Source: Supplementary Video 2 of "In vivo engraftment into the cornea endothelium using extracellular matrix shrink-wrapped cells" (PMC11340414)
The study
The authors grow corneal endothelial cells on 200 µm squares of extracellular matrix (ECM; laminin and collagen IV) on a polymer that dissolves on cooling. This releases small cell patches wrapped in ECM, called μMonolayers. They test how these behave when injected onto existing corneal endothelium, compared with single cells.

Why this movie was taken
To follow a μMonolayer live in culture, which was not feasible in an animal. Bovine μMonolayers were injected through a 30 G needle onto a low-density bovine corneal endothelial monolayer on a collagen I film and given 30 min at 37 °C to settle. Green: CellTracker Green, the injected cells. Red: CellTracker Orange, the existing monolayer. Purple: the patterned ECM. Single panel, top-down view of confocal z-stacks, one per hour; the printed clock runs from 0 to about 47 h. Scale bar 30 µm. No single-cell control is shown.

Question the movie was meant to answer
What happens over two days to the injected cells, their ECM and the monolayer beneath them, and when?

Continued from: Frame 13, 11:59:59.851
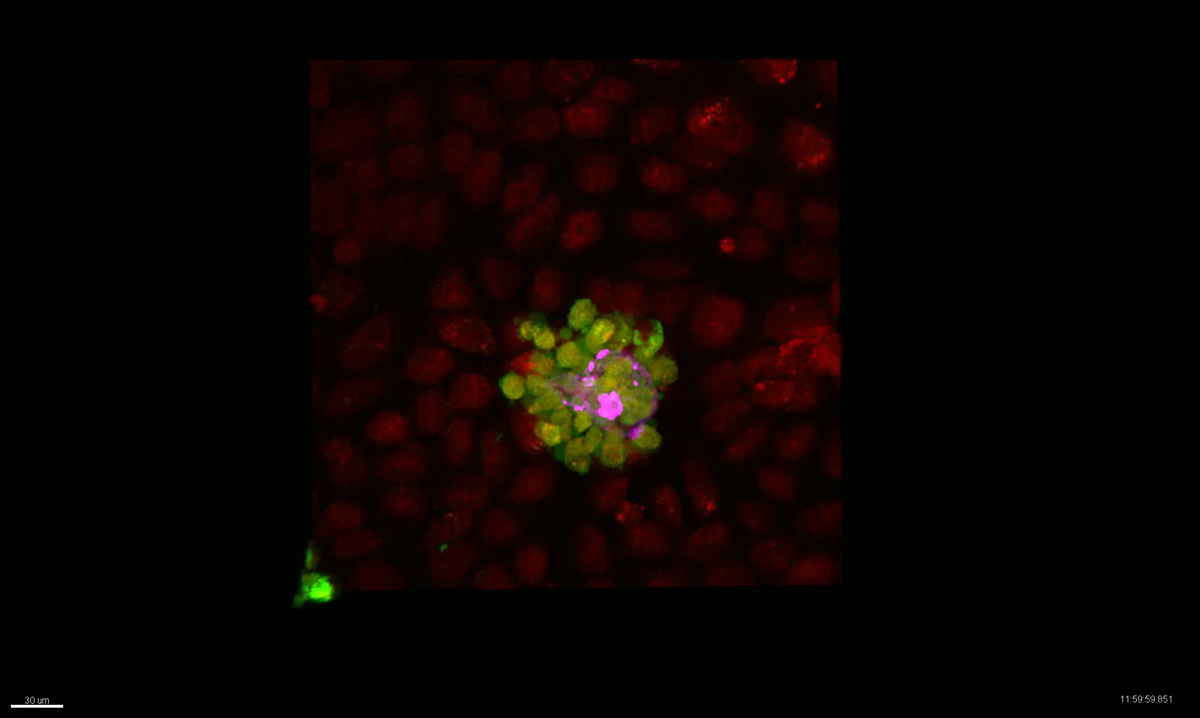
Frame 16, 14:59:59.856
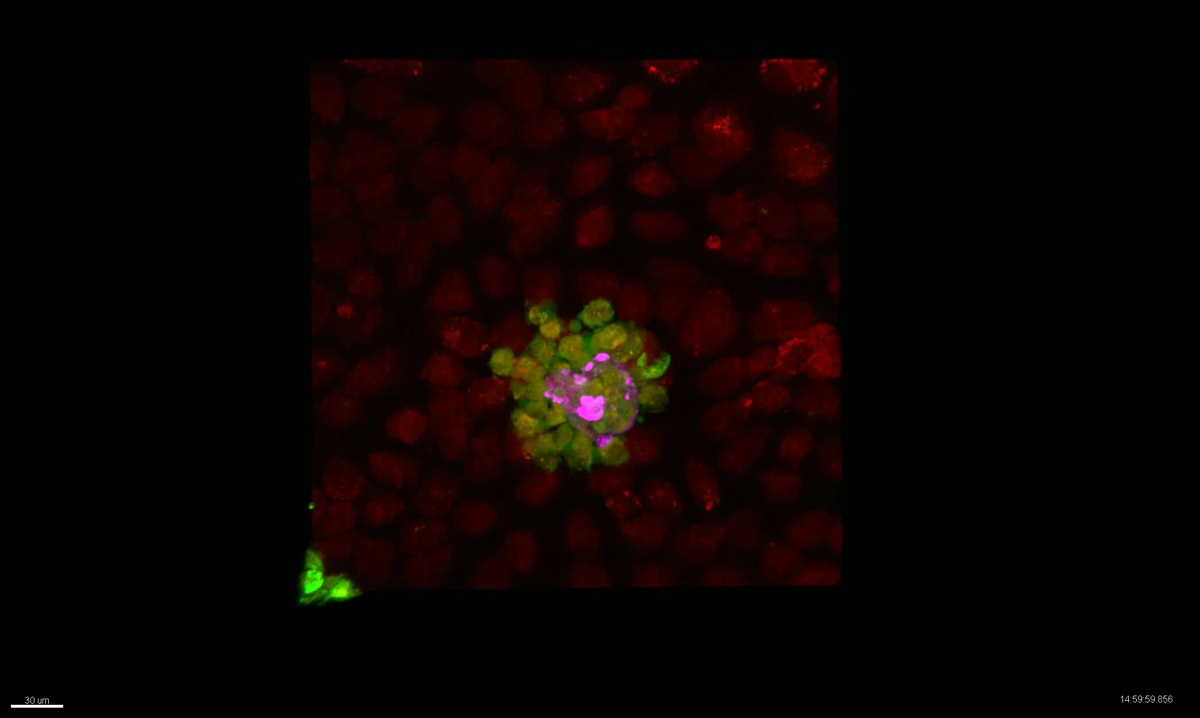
The μMonolayer is still mobile as a unit. It turns about 15-20° and its centre drifts roughly 5 µm, with most of the turning in the first and third hours. The outer cells, the brightest ECM patch and the ECM rim turn together by similar angles, so cell-cell junctions or shared matrix still bind them more strongly than they grip the sheet. This weakens my 10 h suggestion of growing restraint from below. Intermittent traction through renewable contacts would fit, though medium movement remains possible.

Outward movement pauses again: the cluster stays near 100 µm and its marginal cells remain rounded. ECM now shows more clearly as a film across one side of the core, perhaps refolded or less hidden by cells. The mottled crescent cell persists and small CellTracker Green globules lie near the margin, so some cells may be deteriorating.

Several resident cells beside the cluster shift about 8-12 µm toward it, showing that the sheet can rearrange. No opening appears, and the cluster passes over a brighter resident cell at its edge without visibly displacing it.

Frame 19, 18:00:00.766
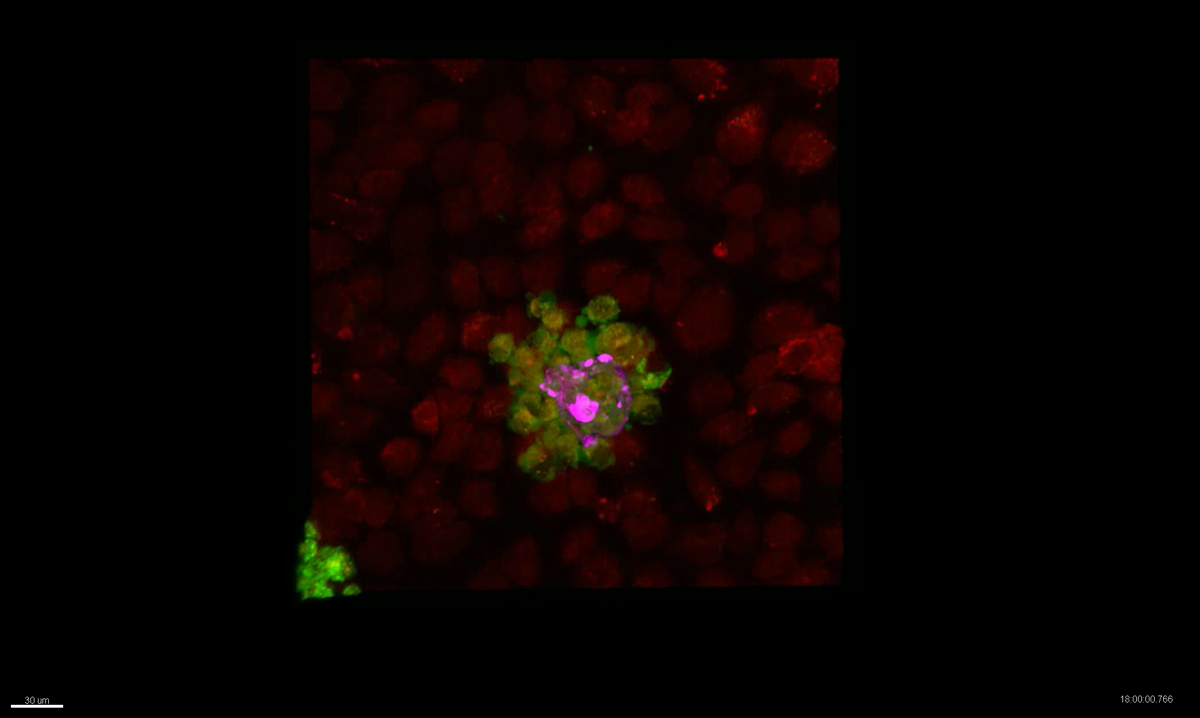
The μMonolayer keeps its internal connections and is now moving no faster than the cells beneath it. It turns about 5-10°, with the ECM rim and most outer cells moving together, while its centre hardly travels. Resident cells on one flank slide about 10 µm toward it, including a speckled cell that now nearly touches its margin, and speckled cells below shift by a similar amount in the direction of the turn. The migrating sheet may therefore be carrying part of the cluster, an alternative to the injected cells' own traction that I underweighted. The earlier large slides, over nearly fixed residents, still need another cause.

Local rearrangement continues: one lower marginal cell advances about 5 µm while its neighbour draws inward, opening a notch. Neither flattens clearly, and the ECM-bounded core stays near 50-55 µm. Resident cells converge without exposing a visible gap for entry.

The CellTracker Green material at the field edge has grown into a knobbly aggregate with no visible ECM. It remains there for hours, so it may be lodged or weakly attached rather than freely drifting debris.

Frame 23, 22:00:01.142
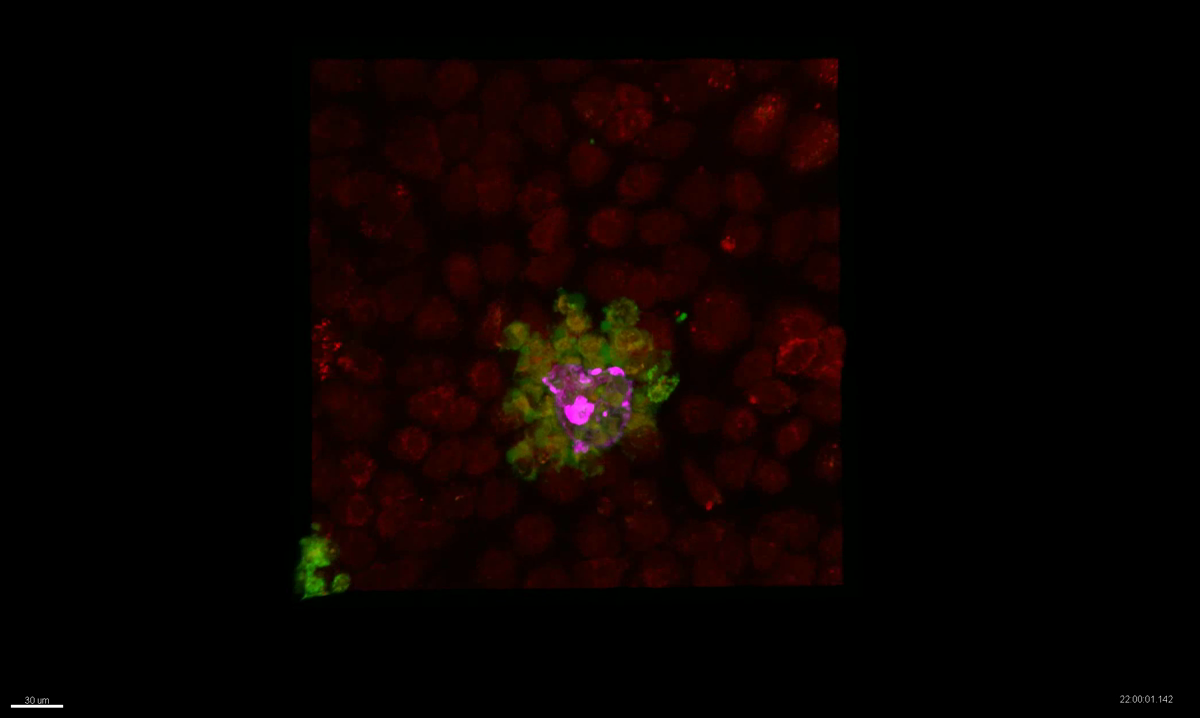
The μMonolayer's marginal cells are starting to lose their rounded shape, perhaps the first sign of adhesion and spreading. Several cells on two neighbouring flanks become angular with frayed, dim CellTracker Green edges by 22 h. These could be thin protrusions, but deteriorating cells would look similar, and the footprint stays near 100-105 µm, so net spreading is unproven. In the side view the mound is about 32 µm tall, many times the thickness of the resident sheet, so its cells are still stacked.

The cluster turns as one, by about 15° with a small drift. The ECM rim keeps its size and shape from above, so cells and matrix remain coupled, but in the side view its raised part sinks by several micrometres toward the base. Resident cells on one flank slide 10-15 µm toward the cluster, roughly following its nearby margin, while those opposite move much less. This strengthens the idea that the sheet helps carry or turn it.

The speckled resident cell touching the margin narrows to a sliver, probably squeezed by its neighbours or partly covered. No gap for integration is visible. The aggregate at the field edge shrinks within view, suggesting it is breaking up or drifting away.

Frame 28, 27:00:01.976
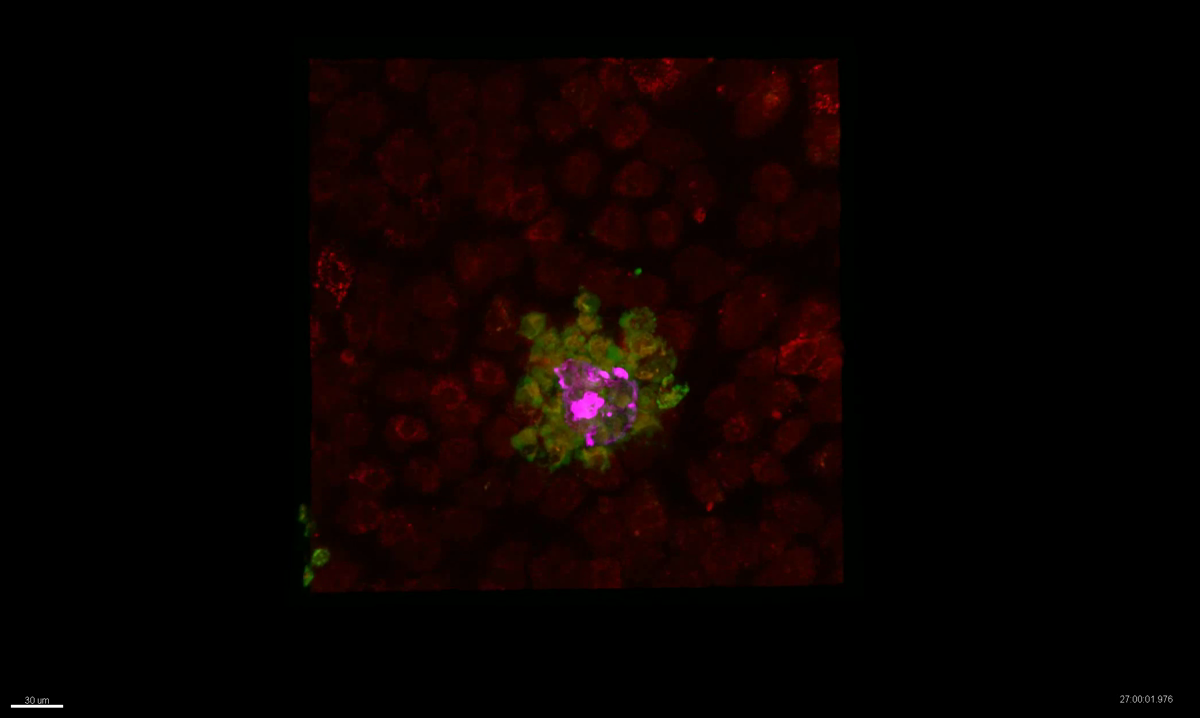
The μMonolayer's matrix has now come down to the base: in the side view the last raised ECM sinks, and all of it forms a flat layer under the middle of the mound, level with the sheet. The laminin and collagen IV therefore lie between injected and resident cells, where they could help anchorage, but at about 46 µm across they underlie only the centre. The cells above stay stacked about 32 µm high, so the cluster has not merged into a single layer.

It remains a connected island. It turns about 5-10° and drifts roughly 5 µm, with marginal cells and ECM moving the same way. The angular margin draws slightly inward rather than advancing, and the footprint stays near 100-105 µm. This weakens my 22 h suggestion of early spreading; reshaping or deterioration there now seems at least as likely.

The resident layer remains active. A speckled cell near the field edge travels about 40 µm in a steady, roughly 8 µm/h run, while many cells nearer the μMonolayer move far less. Motility is therefore uneven, and resident flow cannot be assumed to explain all the cluster's turning. The speckled cell squeezed to a sliver becomes wider as the cluster margin withdraws, so it had been reversibly compressed or covered, not replaced.

The distant CellTracker Green aggregate shrinks mainly as its pieces shift toward and beyond the field edge, although fragmentation is also possible.

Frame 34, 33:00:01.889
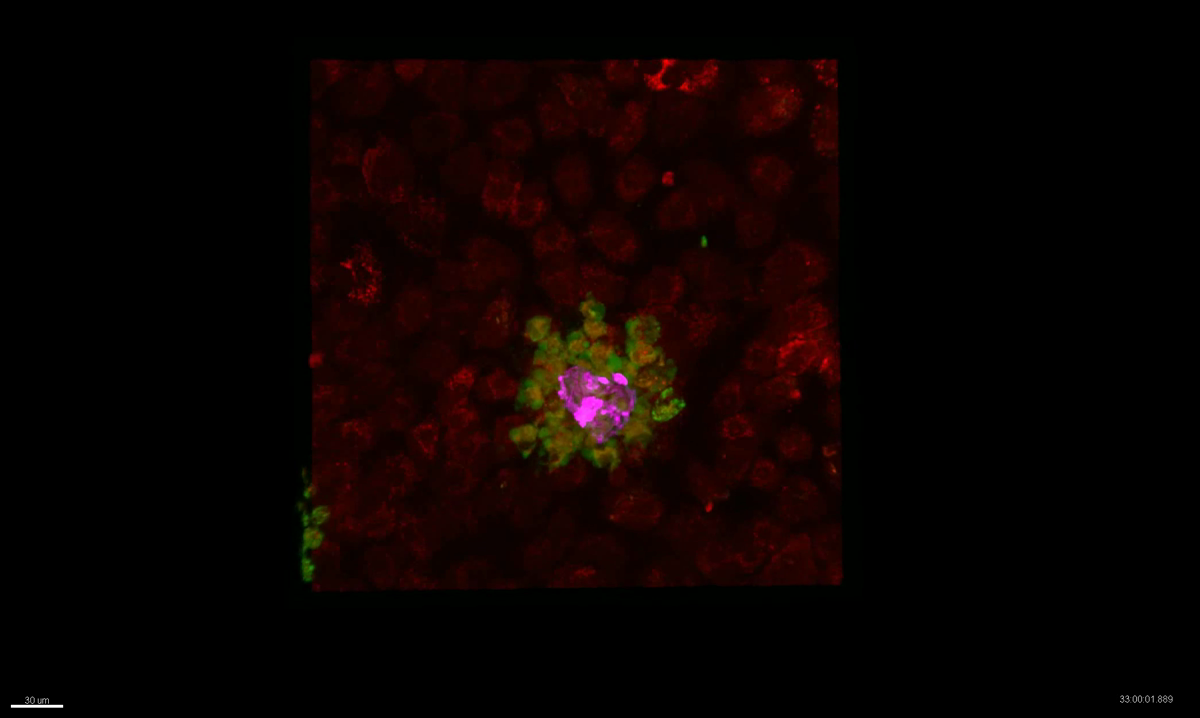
The μMonolayer has nearly stopped turning, while its ECM continues to remodel. The marginal cells shift by only about 3-5 µm, equivalent to a few degrees of turn, and the footprint stays near 100 µm with rounded lobes. This could mean firmer attachment, now that the matrix lies at the base, but with no spreading it could equally mean lower motility or failing cells.

Within two hours the small lower ECM patch is lost or merges into the brightest patch. The smooth arc opposite then breaks into pieces, and the matrix outline tightens by several micrometres, to about 42 µm. In the side view it narrows likewise and stays a low basal layer, without one edge lifting, so tilting is unlikely. Cells above are probably pulling the film together through integrins and actomyosin, although no marker here reports contraction.

The sheet still flows: a speckled resident cell moves steadily about 16 µm toward the cluster, and another nearer cell about 10 µm, without turning it much. This weakens my idea that resident flow drives rotation. No entry gap appears.

More of the distant CellTracker Green aggregate is back in view, so its earlier shrinkage was mostly displacement, not breakup.

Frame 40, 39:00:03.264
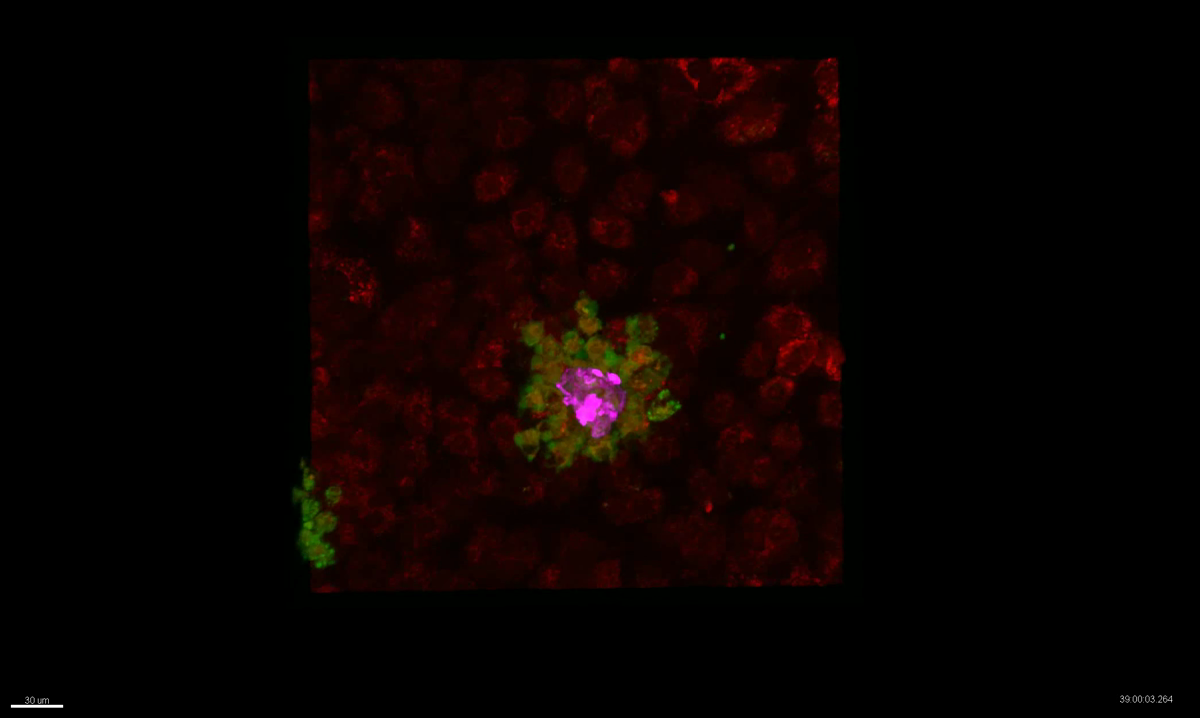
The μMonolayer stays nearly parked while its matrix compacts further and the resident sheet keeps flowing around and probably under its edge. The marginal cells shift only 3-5 µm and remain rounded, and the footprint narrows slightly, to about 95-100 µm. The side view shows the cells still about 32 µm tall, so the injected cells are not spreading into the sheet. The ECM outline draws in to just under 40 µm, mainly because one flank retreats 5-6 µm toward the brightest patch. Seen from the side the ECM narrows by a similar amount and stays flat at the base, without lifting at one edge, so cells are probably bunching a film that lies beneath them.

A resident cell moves steadily about 20-25 µm to the cluster margin without visibly turning or deforming it. This further weakens resident flow as the driver of rotation and suggests poor mechanical coupling between the layers. CellTracker Orange strengthens in one cleft between marginal cells, next to a broad, flat resident cell, so that cell probably extends beneath the margin; no opening for entry appears.

The distant aggregate slides inward by roughly 8 µm, revealing many round bodies about 10 µm wide but no ECM. It is therefore probably a second group of injected cells, not just debris.

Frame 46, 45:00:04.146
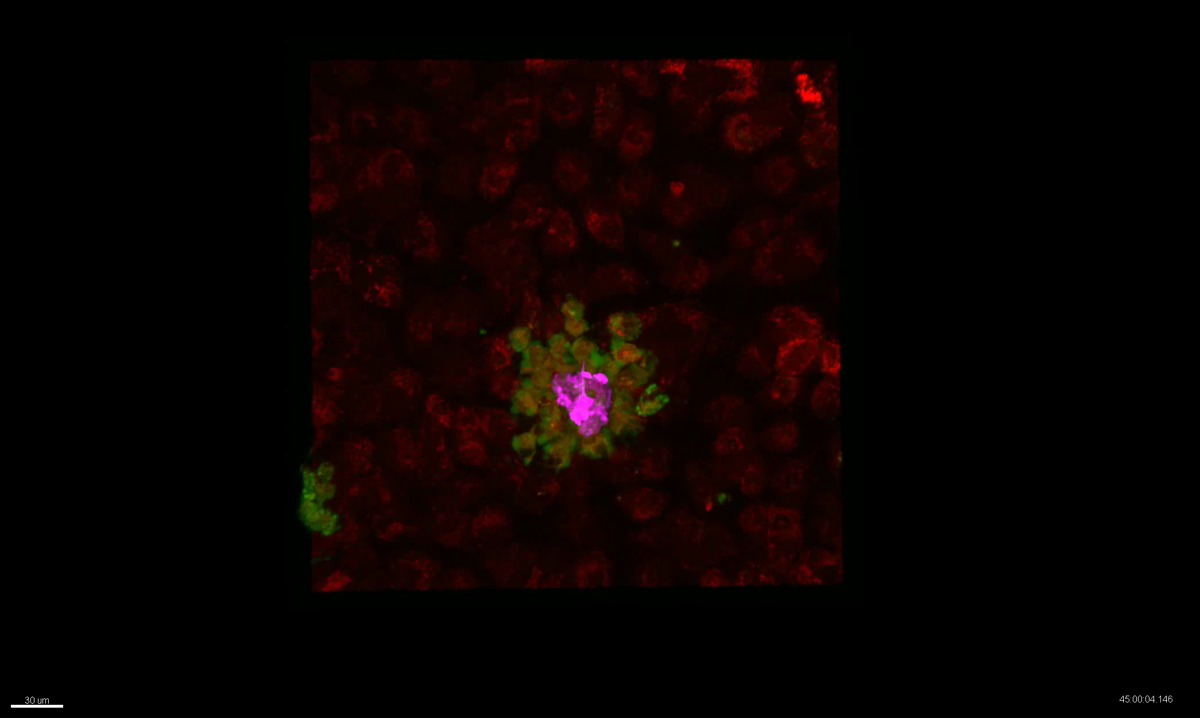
The μMonolayer remains a tethered, rounded mound after 45 h, creeping rather than spreading. Cells on one side move about 7-9 µm while those opposite move only 2-3 µm, a slow turn of roughly 5° with a small drift. ECM goes with them, so cells and matrix are still coupled. The footprint narrows slightly, to about 91 µm across, and no flat margin appears; the side view still shows cells piled about 31 µm high.

The ECM outline narrows to below 35 µm with little change in its other dimension, and in the last hour a thin strand stands out at one edge. In the side view the matrix is a narrower but barely thicker block at the base, so it is being bunched in place rather than tipped up. The strand is probably a pleat in the folding film.

A speckled resident cell travels about 14 µm toward the cluster, and another now abuts its margin, yet no entry gap opens. An intensely labelled, compact resident body enters at a far corner, perhaps a rounded, dying cell.

The second injected group shortens from about 50 to 32 µm. Because it also shifts at the field edge, compaction, tilting and loss of cells cannot be separated.

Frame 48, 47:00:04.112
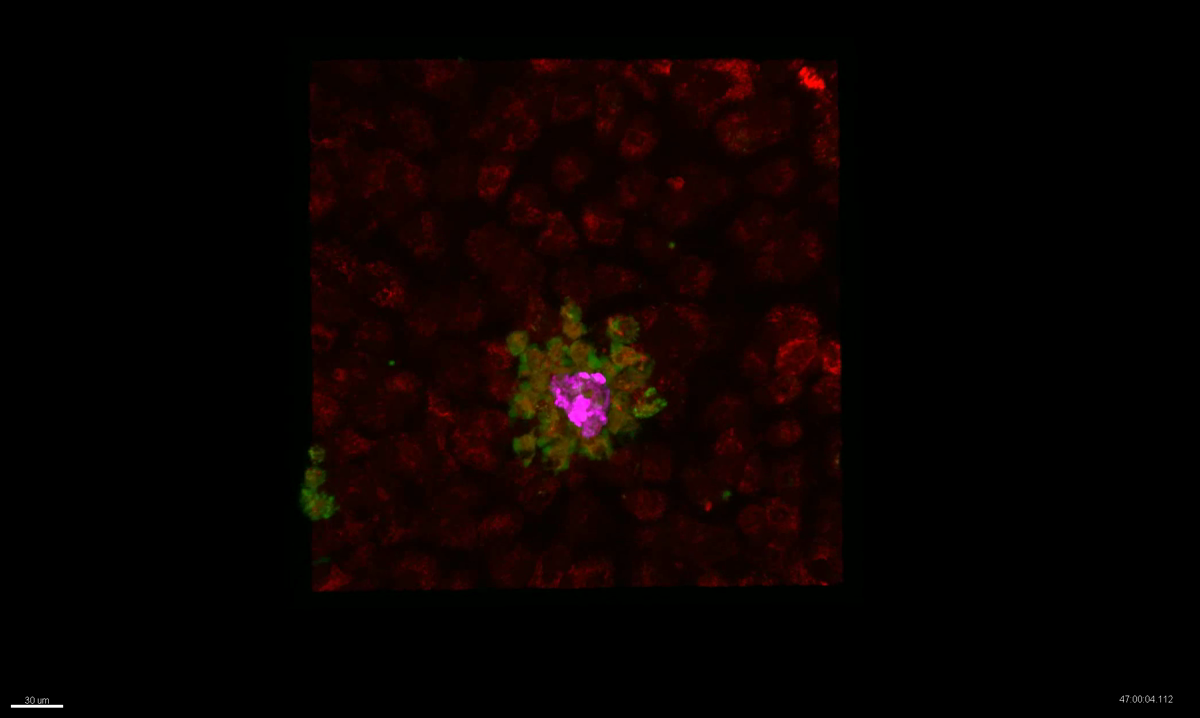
The μMonolayer ends the movie as a rounded, cohesive mound on the sheet. Its marginal cells shift only about 1-3 µm, with no sustained turn or spreading. A small CellTracker Green fragment meanwhile travels about 55 µm, mostly in the second hour. If drifting medium carries it, the cluster's stillness fits some adhesion, although a larger, heavier body would also resist drift.

The ECM outline holds near 35 µm, so compaction pauses. The strand projecting from its edge is lost by 46 h, suggesting that the pleat was transient or tilted out of view.

The second injected group shrinks within view and one end narrows to a short chain of round cells. They are probably rearranging while still attached, though some may have left the field. The nearby resident cells move only a few micrometres and show no opening.

By 47 h most injected cells have not integrated. The side view, which runs to 46 h, still shows them stacked about 31 µm above a thin resident sheet, with the compacted ECM at the base beneath the centre, and no CellTracker Green cell has spread out beyond the mound. Its oblique angle cannot exclude fine processes, or a few basal cells, reaching between or beneath residents.

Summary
Corneal endothelium is a barrier and pump one cell thick, so injected cells must attach, reach the collagen and join their neighbours to restore density. The μMonolayer began as a balled-up patch, 55 by 60 µm from above and more than 40 µm tall, with ECM crumpled through it. By 3-5 h it had loosened into distinct round cells spanning nearly 100 µm, first overhanging the sheet, then dropping toward it. Between 4 and 6 h it turned through about 75°, cells and ECM together, so its internal tethers outweighed its grip. A companion side view shows the ball then slumping to a mound about 36 µm tall by 12 h and 32 µm by 19 h, where it stayed, while ECM sank to its base by about 24-27 h. Turning slowed and nearly ceased by 33 h. From 27 to 45 h the ECM outline drew in from about 46 to 35 µm and the footprint eased to 91 µm. Resident cells kept moving, without any visible opening at the cluster.

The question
The movie answers this partly. It times the loosening (0-5 h), the loss of mobility (27-33 h) and the ECM compaction (27-45 h); the side view adds the slump (6-19 h) and the settling of ECM. The ECM neither spreads across the monolayer nor disappears; it ends condensed beneath the centre of the mound, between injected cells and sheet. Residents rearrange but survive as a sheet. Full integration is not reached by 46 h, because the cells are still stacked several times higher than the sheet and none has spread beyond the cluster. Whether some basal cells have entered is unresolved at this oblique angle. True cross-sections with junction staining are needed, and one cluster without a single-cell control cannot show an advantage.

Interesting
First, the matrix meant to aid attachment reaches the interface but shrinks there, ending far smaller than the cell footprint, so most marginal cells have none beneath them. The side view shows it narrowing in place rather than tipping up, so cells probably bunch it through integrins and actomyosin. I am confident of the shrinkage, less so of the cause; myosin or integrin inhibition would test it.

Second, the cluster turns as a unit, then nearly stops soon after the ECM settles at its base. Anchorage through that matrix could cause this, or falling motility. Residents still flow up to its margin from 33 to 45 h without turning it, so the layers may be weakly coupled. Viability dyes, paxillin imaging and gentle flow to test detachment would separate these.

Third, CellTracker Orange signal rises inside the injected cells themselves, by about 40% from 4 to 8 h, while CellTracker Green falls. The change is nearly uniform across the cluster, so the blended signal is not evidence of mixing. Dye shed by residents and taken up, or autofluorescence in stressed cells, would fit; an unlabelled sheet would tell them apart.

